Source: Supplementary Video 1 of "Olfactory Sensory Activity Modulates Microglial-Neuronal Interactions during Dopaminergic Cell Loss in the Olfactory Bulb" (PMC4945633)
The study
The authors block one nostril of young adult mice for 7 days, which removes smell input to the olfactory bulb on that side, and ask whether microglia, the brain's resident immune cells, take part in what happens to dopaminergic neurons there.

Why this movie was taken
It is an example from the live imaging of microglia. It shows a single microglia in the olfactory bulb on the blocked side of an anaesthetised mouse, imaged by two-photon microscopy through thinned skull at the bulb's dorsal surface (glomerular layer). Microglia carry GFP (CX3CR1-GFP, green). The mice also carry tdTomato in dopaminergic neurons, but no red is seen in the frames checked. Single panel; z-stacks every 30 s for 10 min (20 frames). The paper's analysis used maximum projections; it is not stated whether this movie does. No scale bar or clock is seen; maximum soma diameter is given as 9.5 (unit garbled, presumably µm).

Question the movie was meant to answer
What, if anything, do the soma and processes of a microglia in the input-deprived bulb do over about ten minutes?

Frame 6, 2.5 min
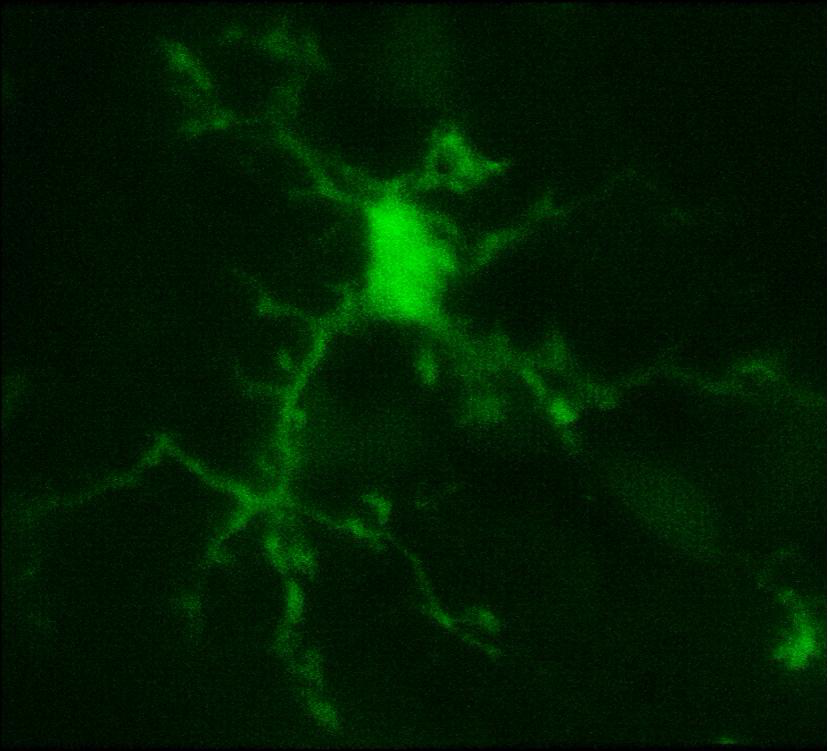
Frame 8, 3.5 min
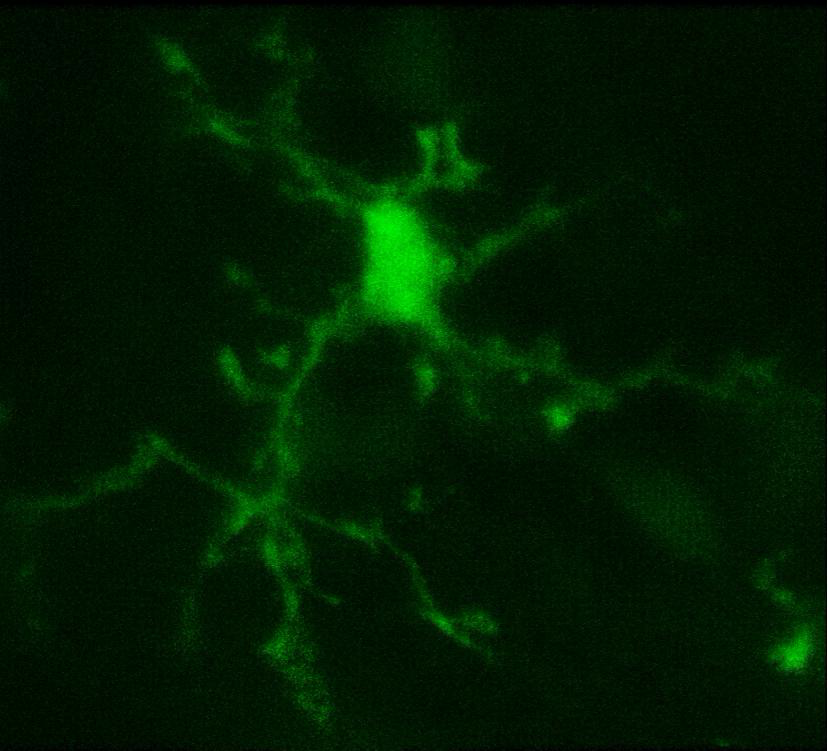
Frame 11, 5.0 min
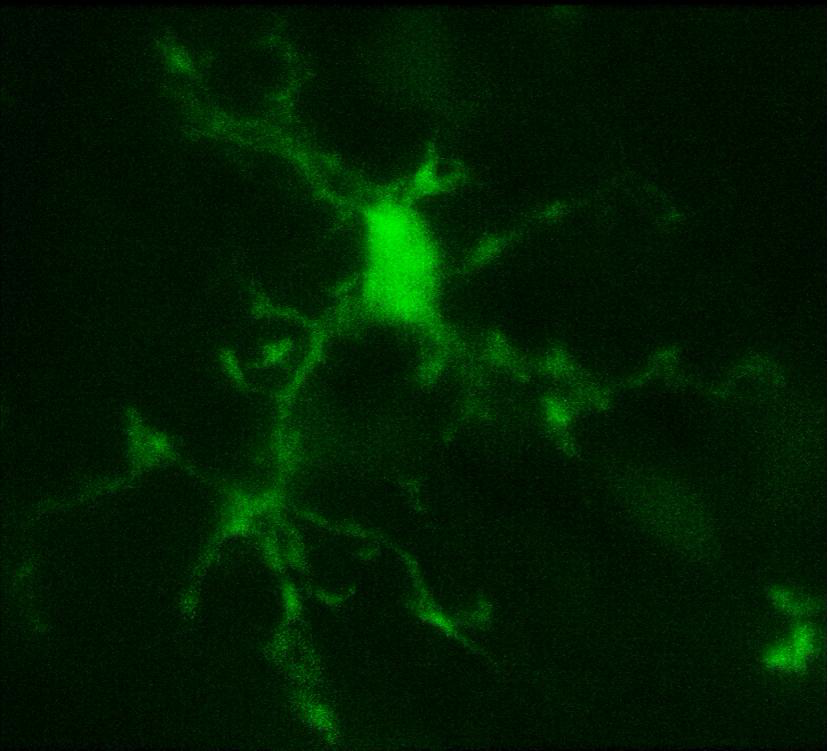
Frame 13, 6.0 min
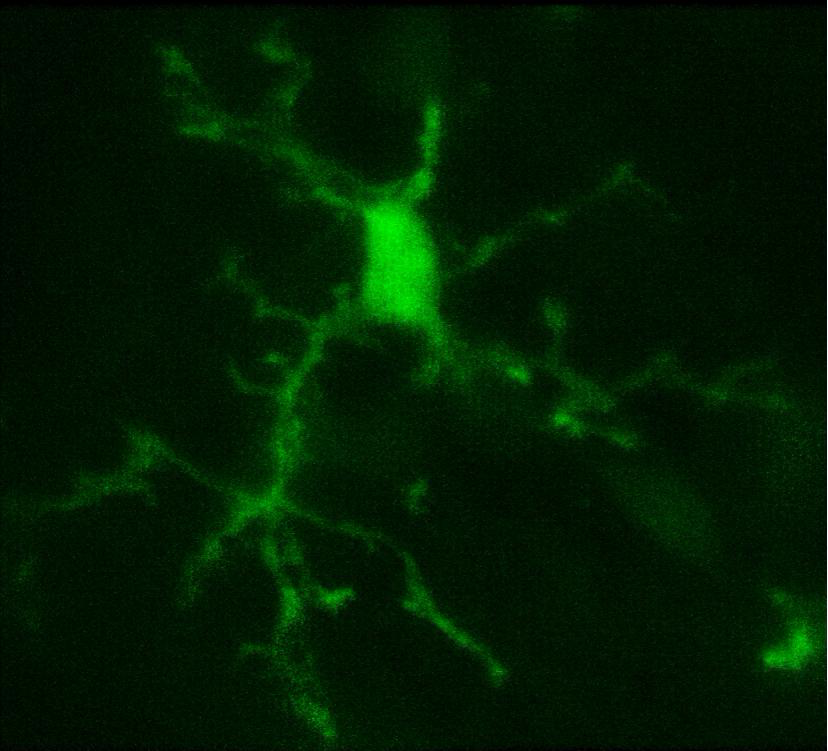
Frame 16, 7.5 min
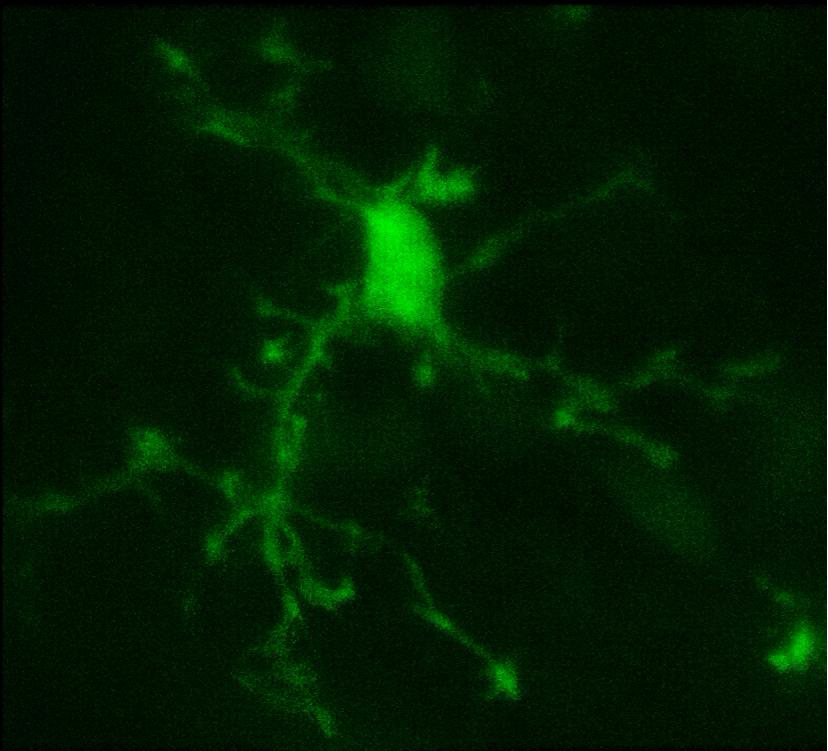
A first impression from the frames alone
The cell appears to repeat a veil-then-bulb sequence at the same place, about four to five minutes apart. Seen: a broad faint veil forms beside the lower pole around 2.0-2.5 min and a bright bulb stands just below the soma at 2.5-3.5 min. The bulb is joined to the soma at 4.0-5.0 min and then lost. A second veil spreads at 6.5 min, splits into fingers at 7.0 min and leaves a bulb at nearly the same spot from 7.5 to 9.0 min. The notes treat the two veils as separate short events and do not link the bulbs. Inference: the cell may sweep a flat lamella over the underlying cell and keep one contact at a preferred point, then repeat. Two cycles do not establish a rhythm, and in the first cycle veil and bulb overlap in time.

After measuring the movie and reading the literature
One lingering knob, not a repeated sweep
Under one microglia's cell body, a small knob brightens twice at almost the same spot about five minutes apart, but it can be followed in between and only one of the two brightenings follows a new sheet, so the movie shows ordinary restless process movement rather than a repeated sweep-then-touch routine.

The first reader saw a microglia in the odour-deprived bulb twice spread a thin veil beside its soma, each time leaving a bright bulb at one point on the rim of a dark, neuron-sized space. Three tests this would need cannot be run: no depth information, no neuronal signal, and only ten minutes of one cell.

Part of it is real. After registration to the soma, a bright knob stands below it in frames 7-8 (3.0-3.5 min) and again in frames 17-19 (8.0-9.0 min), within about 3 pixels, roughly 0.2 µm. Nothing in brightness, saturation or frame order suggests an artefact.

The sequence built on it does not hold. First, the knob is not clearly lost. A local peak is found at the site in 15 of 15 frames from 6 to 20, and its outline overlaps the previous one by 0.51-0.82 at every step from frame 6 to 19. Its signal falls by about a third but stays above the earlier level. Frame 14 counts against this: there the knob is no brighter than the veil, so one tip could have replaced another. Second, only one of two veils fits. The first is a standing fan, already bright at frame 1, and the knob arises beside it across a dark gap. The second is a clear pulse in frames 14-15 with a knob left at its edge. Third, return is common here: 9 of 45 other bright sites dim and rebrighten at least as deeply, though these were not matched for distance from the soma. A delayed veil-to-bulb correlation just exceeds its weak null in one window and not in another.

The simplest reading is one short protrusion that persists for at least 6.5 minutes and changes shape, beside a branch that spreads and collapses once. That it is a single protrusion is inference; that it touches a neuron, and why it moves, are untested.

The source paper reports rapid extension and retraction and measures whole-cell perimeter in projections, not this sequence. Stills in Fig. 5B show, by eye, a faint patch and then a knob under another soma, which mildly favours the first reader's veil-to-bulb step, but frames are 2 min apart and the authors mark only an extension. Figs 4, 6 and 7 and both other movies are fixed tissue.

The nearest opened paper describes bulbous-tipped microglial contacts in visual cortex, several within an hour. Repeated wrapping of one axon is reported in stimulated slices. An olfactory bulb study supplies the right control, shuffled images. What is left as new is a local detail in one cell.

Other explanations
(1) Two tips in succession, possibly at different depths, the change hidden by the veil at frame 14. For: ratio 0.99 there; a projection is likely. Against: same x-y to about 0.2 µm, peak still detected. About 20%.
(2) Repeated veil-then-bulb behaviour with a preferred contact point. For: same spot; weak delayed correlation; 1 of 2 events fits; a look-alike in Fig. 5B. Against: first event does not fit; the knob is not lost; 9 of 45 other sites recur as deeply. About 7%.
(3) Focus, drift or display artefact. Against: flat global signal, soma registration, neighbouring structures change independently. About 3%.

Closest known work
Nearest: PMC2970556 (Tremblay 2010; passages opened): in vivo two-photon; bulbous-ended microglial processes contacting axon terminals and spines, multiple contacts over 1 h, crown- or cup-like endings after dark adaptation. Differs: visual cortex, labelled targets, motility fell on deprivation. Left as new: only a single-cell local detail, one knob that broadens and re-forms near the soma in deprived olfactory bulb.
PMC4945633 (source, opened): same preparation; no local sequence.
PMC4717304 (review, passages opened): contacts lasting 5-30 min; bulbous endings tied to activity.
PMC4916329 (passages opened): axon 'repeatedly wrapped' after over-stimulation, slices, 3-min frames.
PMC7062469 (passages opened): olfactory bulb in vivo; spine encounters tested against shuffled images.
PMC12782555 (passages opened): reversible envelopment of neuronal somata by reactive microglia in prion-infected slices; whole-cell.
PMC13365027 and PMC12947303 (passages opened): general motility; nothing matching.

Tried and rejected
Drift, bleaching and global focus as causes: rejected. 'Bulb lost between cycles': not supported by trace, kymograph or frame-to-frame overlap, with frame 14 left open. Veil leads bulb: delayed correlation 0.39 against a 95th percentile of 0.36 in one window, 0.40 against 0.48 in another; not accepted. First site comparison used weak sites and a wide radius; repeated with stricter settings, same conclusion. Caveat: those sites are mostly moving branches, not matched for distance from the soma. A check failed on a missing module. Searches 18, 22, 23 did not return the original filopodia-surveillance or somatic-junction papers, so they were not opened.

